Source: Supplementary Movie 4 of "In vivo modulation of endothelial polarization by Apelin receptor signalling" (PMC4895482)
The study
The authors made a zebrafish line with the Golgi apparatus labelled in endothelial cells, the cells lining blood vessels. They use it to follow where the Golgi lies relative to the nucleus in living embryos and larvae, and test what blood flow and Apelin receptor signalling do to this position. They call a cell polarized when its Golgi lies on the upstream side of the nucleus.

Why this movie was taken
It is part of the blood flow manipulation experiments. A Tg(kdrl:NLS-EGFP);Tg(fli1a:B4GALT1-mCherry) larva is treated with 10 mM BDM, a drug used here to stop the heartbeat, starting at 96 hours post fertilization. Green: endothelial nuclei. Red: endothelial Golgi. Single panel, confocal time-lapse. The printed clock runs from 0:00:00 to 7:59:60, read as hours:minutes:seconds (about 8 h). Scale bar 20 µm. The matching figure concerns the dorsal aorta and is shown anterior left, dorsal up; the movie has no vessel or orientation labels, so assuming the same view is uncertain.

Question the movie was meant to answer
Does the position of the Golgi relative to the nucleus in endothelial cells change during BDM treatment, and if so, when and in which direction?

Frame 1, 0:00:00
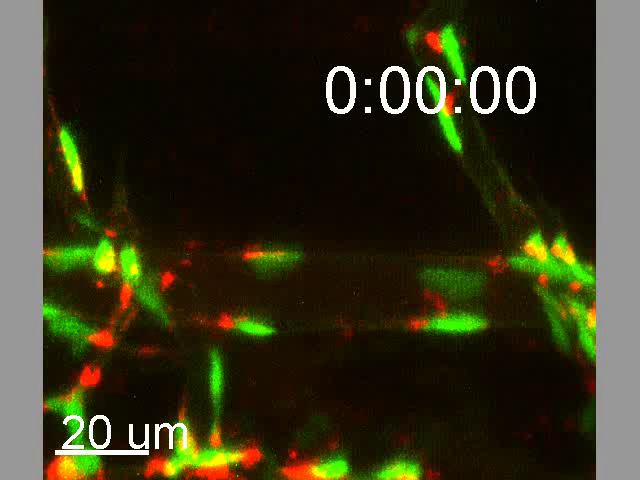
The endothelial cells lining these vessels are flattened against the wall, where flowing blood exerts shear on them. Each cell can orient itself along that force, and the readout is the side of its NLS-EGFP nucleus on which the B4GALT1-mCherry Golgi sits. The Golgi usually lies beside the centrosome, so its position reports the cell's internal microtubule and secretory axis. BDM inhibits muscle myosin and stops the heart, which asks whether this axis needs continuous flow to persist. The drug could also affect non-muscle myosin in the endothelium, so an effect would not automatically be due to flow alone.

At the start, the cells of the lengthwise vessel, probably the dorsal aorta, are still polarized. Its spindle-shaped nuclei lie along the vessel axis, and the three clearest (one on the upper wall, two on the lower) each have a compact Golgi at or just beyond the same end. If anterior is left, as in the matching figure, that end faces the heart and so is upstream. The steep side branches, probably intersegmental vessels, and the crowded vessel below, probably venous, contain Golgi in more varied positions, often overlapping nuclei, so pairing is less certain there. The lumen, about 16 µm wide, shows an even haze without the bright streaks, probably passing cells, seen in the aorta of the untreated embryo in Movie 2. Circulation may therefore already have stopped, although that embryo is three days younger.

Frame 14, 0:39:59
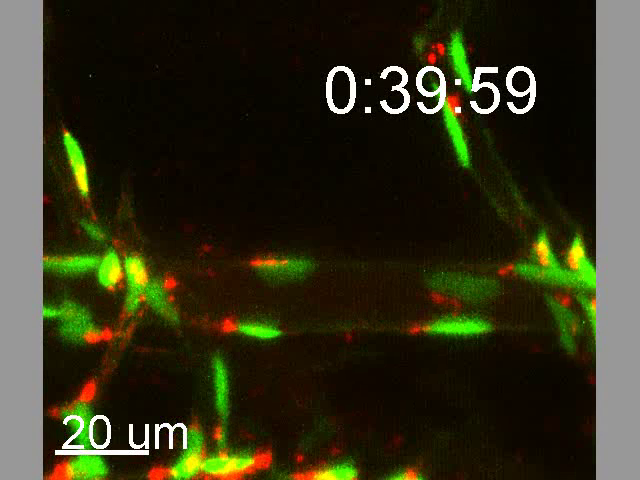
The aortic endothelial cells hold their polarity through the first 40 minutes of BDM. The three clearest cells each keep a compact Golgi at the same, presumably upstream, nuclear end, even as the whole tissue drifts slightly. If flow has already stopped, the axis does not collapse as soon as shear is lost. The centrosome and its microtubules probably hold the Golgi in place for a while, although a heart still slowing would look the same.

The Golgi itself is less static elsewhere. In the uppermost cell of the large side branch, one compact body at 20 minutes has become several puncta by 40, still beside the nucleus. A Golgi near the lower aortic wall at the other branch junction also resolves into two pieces. Ordinary ribbon remodelling, a drug effect on the cytoskeleton or a small focal shift could explain this; none of it yet shows a change of side.

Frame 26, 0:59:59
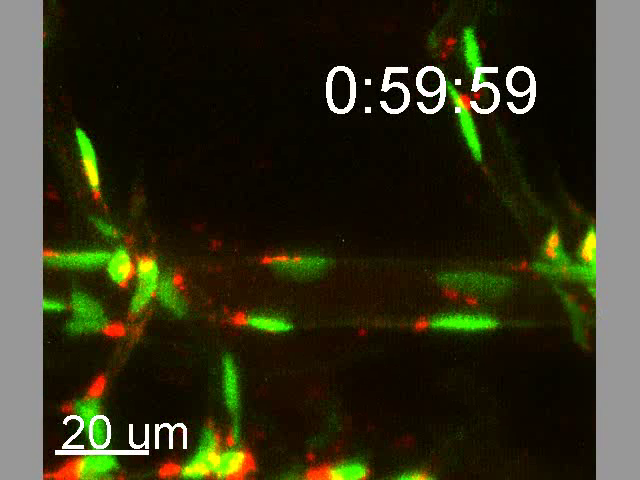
The aortic cells still hold their axis after an hour in BDM. In the three reference cells the Golgi stays at the same, presumably upstream, end as the tissue drifts, reaching about 2 to 4 µm past the nucleus. Drift has also brought into view the Golgi of a long upper-wall cell beside the left branch junction, which appears to lie toward that end too. If flow has stopped, polarity is outlasting the shear; in cultured endothelium it persisted for at least an hour after flow ended (PMC3798183). The movie does not show when the heartbeat stopped. The aorta has narrowed slightly, from about 16 to 15 µm, so wall load may already be changing.

Golgi shape is more changeable than Golgi side. The two pieces near the lower wall at the left junction are again one compact body, which favours reversible ribbon remodelling or a focal shift over progressive fragmentation. The uppermost cell of the large branch still has scattered puncta. In the left branch, the small Golgi punctum beyond the aorta-facing end of the nucleus, present from the start, is more prominent, so its side has not changed.

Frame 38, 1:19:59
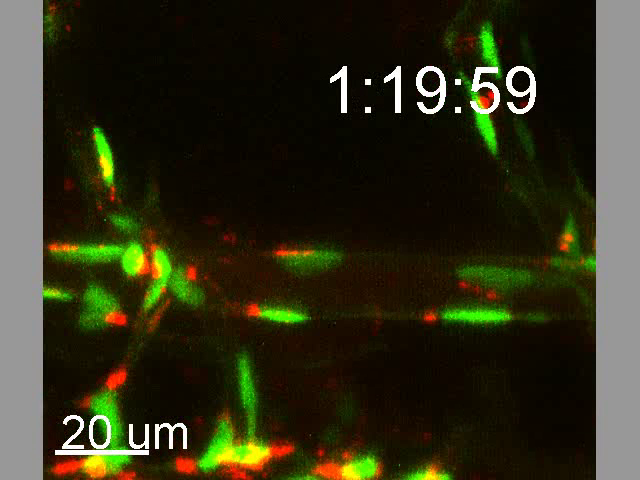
The aortic endothelial cells keep their axis after 80 minutes in BDM, but the spacing between nucleus and Golgi shifts differently in each cell. In the left lower-wall cell the Golgi is more compact and projects about 2 µm past the nucleus instead of 3, and on the upper wall it projects slightly less. In the right lower-wall cell the opposite happens: the Golgi moves further ahead and opens a gap of about 2 µm. All three stay at the same, presumably upstream, end. These shifts are only a micron or two, so they could be ordinary jostling of nucleus and Golgi, and slight tissue rotation could mimic some of them. The long cell beside the left junction now shows its Golgi over the presumed upstream end of its nucleus, supporting the earlier reading.

Clearer repositioning occurs at that junction. In the tapered cell the Golgi changes from a cap at the dorsal end to a strip along the flank facing its neighbour. The Golgi near the lower wall, previously just off a broad nucleus on the presumed downstream side, now overlaps its edge. If they belong to one cell, its nucleus and Golgi are shifting against each other, but a focal change is also possible. No reference cell has reversed.

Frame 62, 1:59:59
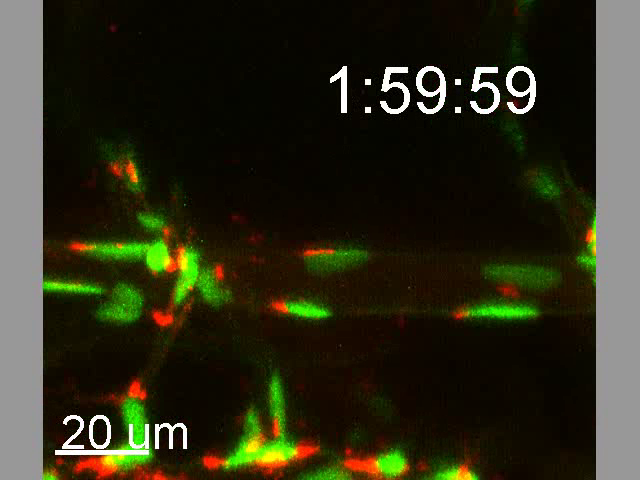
The aortic endothelial cells keep their side after two hours in BDM, while nucleus and Golgi slide back and forth in each cell separately. On the upper wall the Golgi reaches about 2 µm past the presumed upstream end at 1:40, but barely past it by 2:00. On the right of the lower wall the Golgi first leads its nucleus by a gap of nearly 3 µm, then touches it again. The left lower-wall Golgi still projects nearly 3 µm. These unsynchronized swings do not suggest a shared withdrawal of the Golgi, and changing focus, evident as the branch nuclei dim, could contribute. The faint cell above the right one gathers its string of Golgi puncta into one body beneath the nucleus, nearer its middle. The aorta itself has narrowed to about 13 µm, probably because it is losing internal pressure.

At the left junction, the Golgi near the lower wall now lies clear of the broad nucleus on the presumed downstream side, so its earlier overlap was not a sustained approach, and the pairing is doubtful. The slender cell between the vessels shows a Golgi at its ventral end, as its nucleus shifts a few microns ventrally. No reference cell has reversed.

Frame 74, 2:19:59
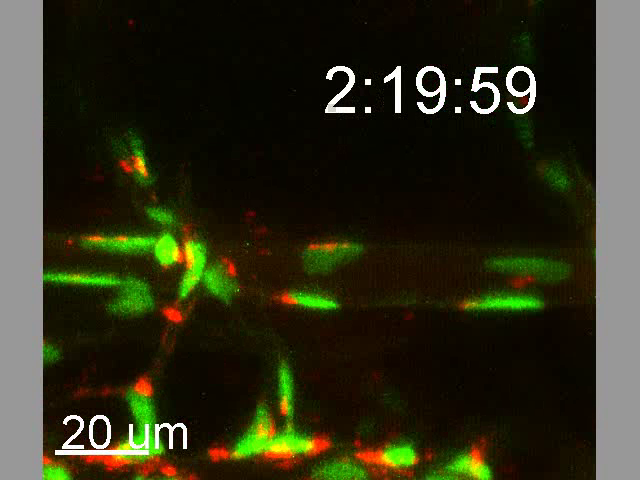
The upper-wall aortic cell begins to lose its clear upstream bias, and it is mainly the nucleus that moves. Measured against the junction, left branch and vein, the nucleus shifts about 2.5 µm toward the presumed upstream end between 2:00 and 2:20, while its Golgi stays within about a micron. The Golgi, which still reached slightly past that end at two hours, is therefore now a strip over the dorsal face of the nucleus, extending past mid-nucleus. In the long cell beside the left junction the Golgi splits into segments along the nucleus, with a small punctum left beyond the upstream end. In the faint cell, the Golgi shifts a micron or two closer to mid-nucleus.

Loss of position varies between cells. The left lower-wall cell keeps a compact upstream Golgi; the right one keeps a dimmer patch at the same end, partly over the nucleus. In cultured endothelium, flow drags nuclei downstream of the Golgi (PMC3798183), so a nucleus drifting back upstream would fit lost drag; altered myosin tension is another possibility. Drift has carried the large branch cells partly out of view. The direction is toward neutral; no reference cell has reversed.

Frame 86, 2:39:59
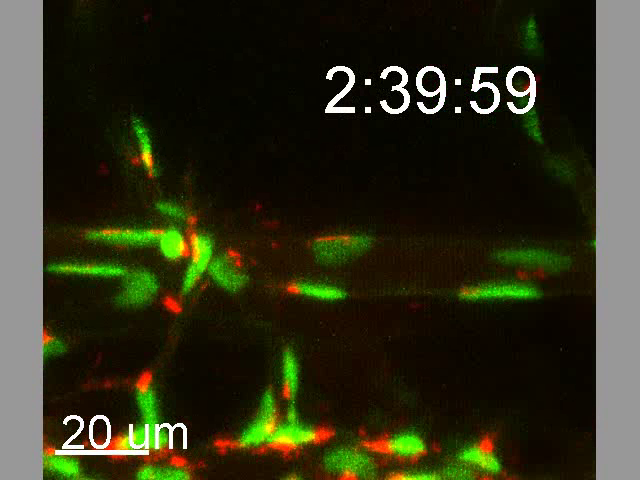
The aortic endothelium is losing its tight Golgi axis cell by cell rather than switching it together. In the right lower-wall cell the nucleus moves about 3 µm toward the presumed upstream end and lengthens to about 14 µm, sliding beneath a Golgi that moves only about a micron; the Golgi overlaps the nuclear end it previously led. In the long upper-wall cell beside the left junction, a new Golgi segment lies over the presumed downstream end of the nucleus and the punctum beyond the upstream end is no longer evident. If that segment is its own rather than the round neighbour's, its ribbon now spans the nucleus. In the faint cell, the Golgi breaks into puncta beneath mid-nucleus, close to neutral.

The left lower-wall cell resists, with its Golgi still about 2 µm past the presumed upstream end. The upper-wall Golgi thins and shortens back toward that end, so its earlier spread was not steady progress. Branch nuclei have sharpened again, so changing focus could explain some of this variation. No reference cell has reversed.

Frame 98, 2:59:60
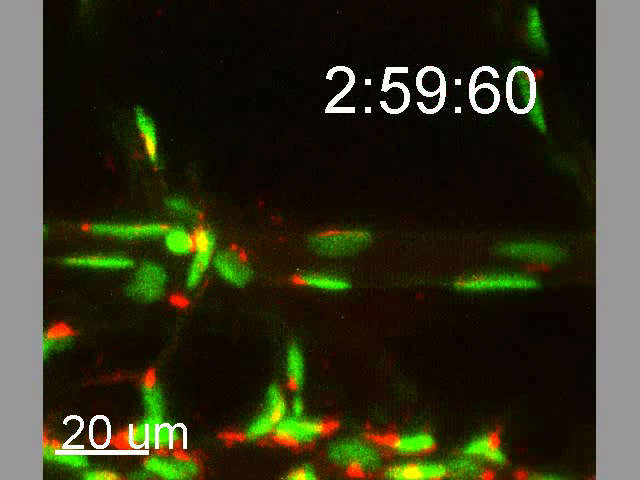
One of the three reference aortic cells has now lost its clear upstream bias after three hours in BDM. In the upper-wall cell, the Golgi ribbon spreads along much of the dorsal face of the nucleus, faintly to its presumed downstream end, while the nucleus now extends past the ribbon upstream. This is neutral rather than reversed. In the right lower-wall cell the Golgi is a dim streak at the presumed upstream end, mostly over the nucleus; both have moved about 2 µm further upstream. The left lower-wall cell keeps a compact Golgi about 2 µm past its nucleus, so cells lose the arrangement at different times. The aorta has narrowed to about 12 µm, mostly by its ventral wall approaching the dorsal one, so these changes take place in a deforming wall.

Other cells show that these positions fluctuate. The long cell beside the left junction again has a punctum beyond its upstream end, so the earlier spread was not lasting. The tapered cell's flank strip gathers over its dorsal end. The faint cell's puncta merge just beyond mid-nucleus, slightly downstream. Tissue rotation could still contribute to the smaller shifts.

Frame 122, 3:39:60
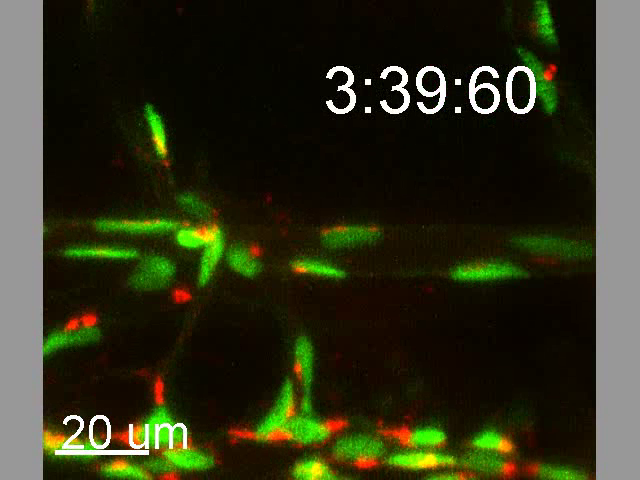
The nuclei of both lower-wall aortic cells slide 4 to 5 µm toward the presumed upstream end by 3 h 40 min, while their Golgi move by less than 2 µm. As a result none of the three reference cells has a Golgi projecting clearly past its upstream end. The left lower-wall Golgi, the last holdout, now overlaps that end, and in the right cell a faint trace lies nearer mid-nucleus. Turning or drift of the vessel should carry a cell's nucleus and Golgi together, so this is probably movement within the cells. In cultured endothelium, flow drags nuclei downstream of the Golgi (PMC3798183); nuclei relaxing upstream would fit removal of that drag, but altered actomyosin or the narrowing wall could also shift them. In the upper-wall cell the ribbon breaks into segments reaching both ends of the nucleus. The long cell beside the left junction draws its upstream punctum onto the nucleus by 3 h 20 min; afterwards its remaining signal lies mainly toward the downstream half.

Other nuclei move too. In the left vessel below the aorta, the nucleus slides several microns ventrally, leaving its elongated Golgi at the dorsal side. In the slender cell, the nucleus now extends ventrally past the Golgi, which lies along its flank.

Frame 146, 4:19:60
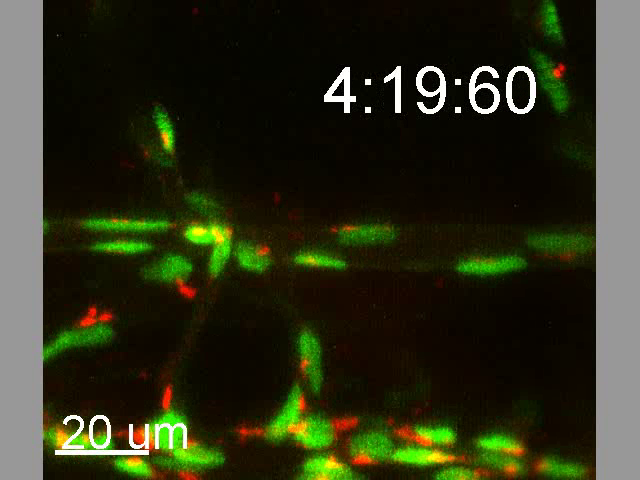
The lower-wall aortic cells reach near neutral, and most of the change comes from nuclei rather than Golgi. In the left lower-wall cell, the nucleus edges another micron or so upstream and the Golgi, dimmer, comes to lie nearer mid-nucleus between 4:00 and 4:20. The right lower-wall cell keeps only a faint trace near mid-nucleus. The upper-wall nucleus moves the other way, about 2 µm downstream, while its Golgi stays put; the Golgi therefore again shows at the presumed upstream end, slightly past the nucleus, so its earlier neutral position was reversible. The opposite shifts on the two walls argue against a uniform drift. The long cell beside the left junction briefly shows an upstream punctum, then mainly mid-nuclear signal. This looks like nuclei shifting past comparatively steady Golgi, not a coordinated reversal.

The slender cell between the vessels keeps its Golgi on the flank, near the middle of a nucleus that has become broader. Near the lower aortic wall, the compact Golgi separates into puncta and then becomes a short strip touching the broad nucleus, making that doubtful pairing somewhat more plausible.

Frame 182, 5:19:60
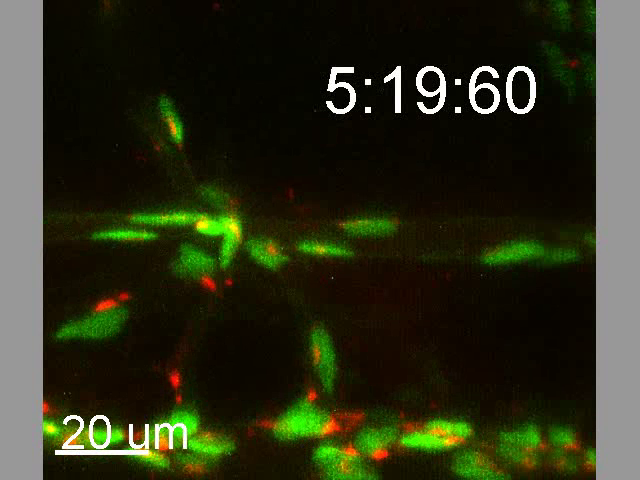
Loosened polarity persists in the aortic endothelium, and changes of Golgi side come largely from moving nuclei. In the long cell beside the left junction, the nucleus slides nearly 10 µm toward the junction relative to the cell below it. By 4:40 this leaves its Golgi punctum at the presumed upstream end, but by 5:00 the Golgi lies nearer mid-nucleus again, then fades. Altered microtubule or actomyosin forces could shift nucleus and Golgi separately.

The upper-wall reference cell alternates. Its Golgi keeps its upstream position until about 5:00; then the nucleus moves nearly 3 µm back upstream and the Golgi becomes a faint streak along it. The left lower-wall Golgi remains near mid-nucleus, its nucleus now displaced about 7 µm upstream relative to neighbouring tissue since the start, its Golgi only about 2 µm. The right one is barely traceable, as drift and blur worsen there. In the rounded cell right of the junction, the Golgi moves from the presumed downstream edge onto the nucleus.

Near the ventral vessel, a nucleus loses its dorsal taper, leaving a Golgi beyond its dorsal edge. There is still no coordinated reversal.

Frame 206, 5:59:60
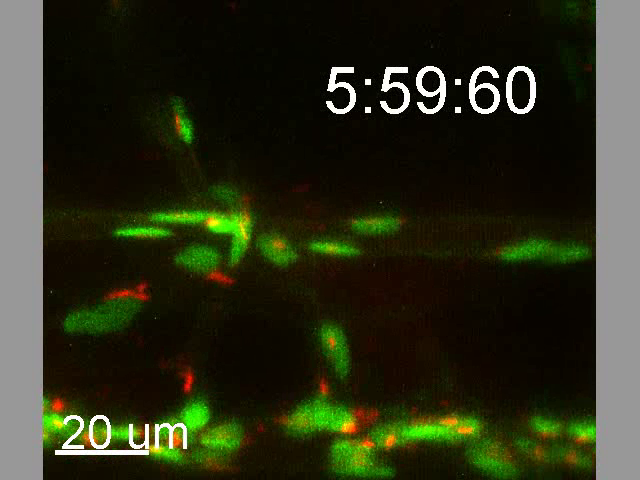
The aortic endothelial cells stay near neutral at six hours, with Golgi settling over or alongside nuclei rather than moving to the opposite end. In the left lower-wall cell the Golgi remains near mid-nucleus, and the upper-wall cell shows only weak signal along the nucleus and toward both ends. In the rounded cell right of the junction, the Golgi shifts from the presumed downstream half to the dorsal middle. A faint trace reappears at the upstream end of the right lower-wall nucleus, so its earlier disappearance was probably at least partly focal. There is still no coordinated reversal. The aorta is now about 9 µm wide, little more than half its starting width, so the cells sit in a much slacker vessel.

The Golgi itself remains dynamic. Near the lower aortic wall, two pieces join into one strip by 5:40; the broad nucleus first extends over it, then rounds up and draws back. Ribbon remodelling and nuclear movement, probably driven by microtubules and residual actomyosin, are therefore still active. In the slender cell, the flank Golgi gathers over the dorsal half of the nucleus, while the left-branch Golgi shifts away from its aorta-facing end.

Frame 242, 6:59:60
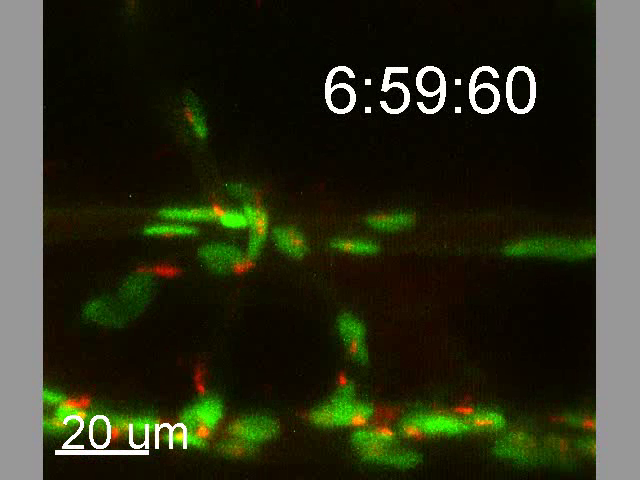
The aortic endothelial cells remain near neutral at seven hours, with no coordinated reversal. The left lower-wall cell keeps its Golgi close to mid-nucleus, slightly toward the presumed upstream end, and in the upper-wall cell a weak patch lies over the nucleus, also slightly upstream of its middle. The right one has lost its trace again, so its side cannot be read. In the rounded cell, the Golgi swings back from the dorsal middle to the presumed downstream half, consistent with fluctuation around neutral.

Below the aorta, a cell appears to be moving toward it: its strip-like Golgi advances about 5 µm toward the lower aortic wall while the bulk of the broad nucleus lags, a Golgi-first arrangement expected of a migrating cell. Nucleus and Golgi shift elsewhere too, probably through microtubule forces and residual actomyosin. In the slender cell, by 7:00 the Golgi passes from the dorsal to the ventral half as the nucleus moves dorsally. At the left junction, a bright Golgi separates from the round nucleus and now sits between it and the long nucleus; with ownership unclear, this is not evidence of reversal. Near the ventral vessel, a nucleus regrows its dorsal taper toward its Golgi, so its earlier retraction was reversible.

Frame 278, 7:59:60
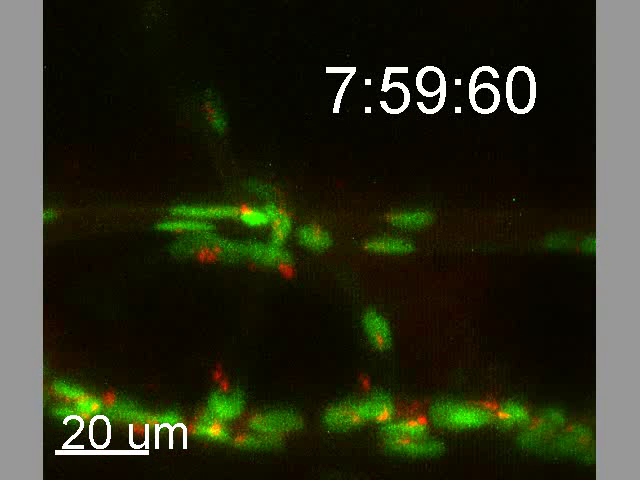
The endothelium remains mobile after eight hours in BDM: a faint nucleus below the aorta elongates to nearly 27 µm by 7:20, thins into a rod aimed at the lower aortic wall, and by 7:59 a faint elongated nucleus, probably the same one, lies along that wall. The nearby Golgi moves only a few microns while the nucleus travels over 10 µm, so a Golgi first ahead of the nucleus becomes puncta along its ventral flank. If the two belong together, the Golgi led and the nucleus has caught up, as in a migrating cell squeezing through tissue, perhaps through microtubule motors or residual actomyosin.

Aortic polarity is not heading for reversal. In the left lower-wall cell the Golgi returns from near mid-nucleus to the presumed upstream end by 7:20 and ends there as a faint spot, partly because the nucleus drifts 2 to 3 µm back downstream. The upper-wall Golgi signal also ends near its upstream end. The third reference cell is unreadable. Overall, polarity weakens toward neutral from about two hours, unevenly and partly reversibly. Lost flow could explain this, but so could a direct drug effect, since the movie shows neither the heartbeat nor an untreated larva.

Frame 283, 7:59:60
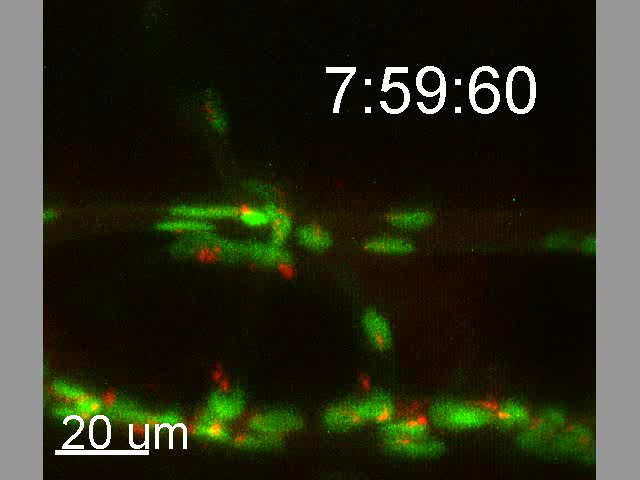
The endothelium shows no new behaviour here. The clock has not advanced and every nucleus and Golgi is in the same place, so this is a held last frame and not evidence that the cells have settled.

The answer to the movie's question therefore rests on the preceding eight hours. Aortic polarity loosens from about two hours, cell by cell and partly reversibly, toward a Golgi over or beside the nucleus, without a coordinated switch downstream. Much of this comes from nuclei moving past comparatively steady Golgi, in the lower-wall cells by several microns upstream. The final state is mixed: the left lower-wall and upper-wall cells again show weak Golgi signal near the presumed upstream end, so the arrangement is probably less firmly held rather than permanently lost. Nothing here separates lost flow from direct BDM effects on the cytoskeleton.

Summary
Endothelial cells can align their nucleus–Golgi axis with flow, and the position of the B4GALT1-mCherry Golgi beside the NLS-EGFP nucleus reports that axis. At 0:00 the three reference cells of the probable aorta all carry a compact Golgi at the same, presumably upstream, nuclear end. They hold this side for about two hours, while the spacing between Golgi and nucleus fluctuates by a micron or two. From about 2:20 to 4:20 the Golgi comes to lie over the nucleus, cell by cell and partly reversibly. From then to 7:00 it stays mostly near neutral, apart from a spell upstream in the upper-wall cell at 4:20 to 5:00. By 8:00 two reference cells again show weak signal toward the starting end, and the third is unreadable.

Much of the change is nuclear movement. Relative to neighbouring tissue, the two lower-wall nuclei shift about 7 and 11 µm upstream by 5:00, while their Golgi shift about 2 and 7 µm. Meanwhile the vessel narrows steadily, from about 16 µm at 0:00 to 12 µm at 3:00 and 9 µm from about 6:00, probably because the lumen loses pressure without a heartbeat.

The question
Partly answered. Golgi position relative to the nucleus does change: it moves from a shared, presumably upstream, end toward neutral, with no coordinated downstream switch. Compare 0:00 and 1:59:59 (side kept) with 2:59:60 (upper-wall ribbon spread along its nucleus, left lower-wall Golgi still at its end) and 5:59:60 (Golgi over or beside nuclei). The 7:59:60 frame shows partial, weak return.

The limits are three reference cells, assumed flow direction, Golgi signal fading to about a quarter in two of them, drift and wall narrowing. By 6:00 the right lower-wall nucleus may also overlap the faint cell's nucleus. The lumen shows no streaks of passing cells at any time, so flow may have stopped before 0:00. Without a visible heartbeat or an untreated larva, the movie cannot separate lost flow from direct BDM effects.

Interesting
First, nuclei move over comparatively steady Golgi. Between 3:00 and 4:40 the left lower-wall nucleus slides about 6 µm upstream while its Golgi shifts about 1 µm, and the upper-wall cell regains its side at 4:20 when its nucleus moves back downstream. In cultured endothelium, flow polarizes cells by dragging nuclei downstream (PMC3798183), so relaxation of dragged nuclei is an attractive guess. I am fairly sure of the movement, not of the cause. Tracking nucleus, centrosome and cell borders during BDM and washout, compared with stopping the heart genetically, would test it.

Second, the aorta narrows by nearly half, mostly as its ventral wall approaches the dorsal one. Lost pressure or altered wall tension could cause this, and either could affect polarity independently of shear. I am fairly sure of the narrowing, less so of the cause. Volumetric imaging with a lumen tracer, with and without a heartbeat, would test it.

Third, a cell below the aorta seems to migrate toward it with its Golgi ahead; its nucleus then stretches to about 27 µm, catches up and probably lies along the lower wall by 8:00. Endothelial migration may thus continue in BDM and change measured polarity. I am moderately sure; ownership is uncertain. Membrane labelling, and perturbing microtubules or endothelial myosin, would test it.

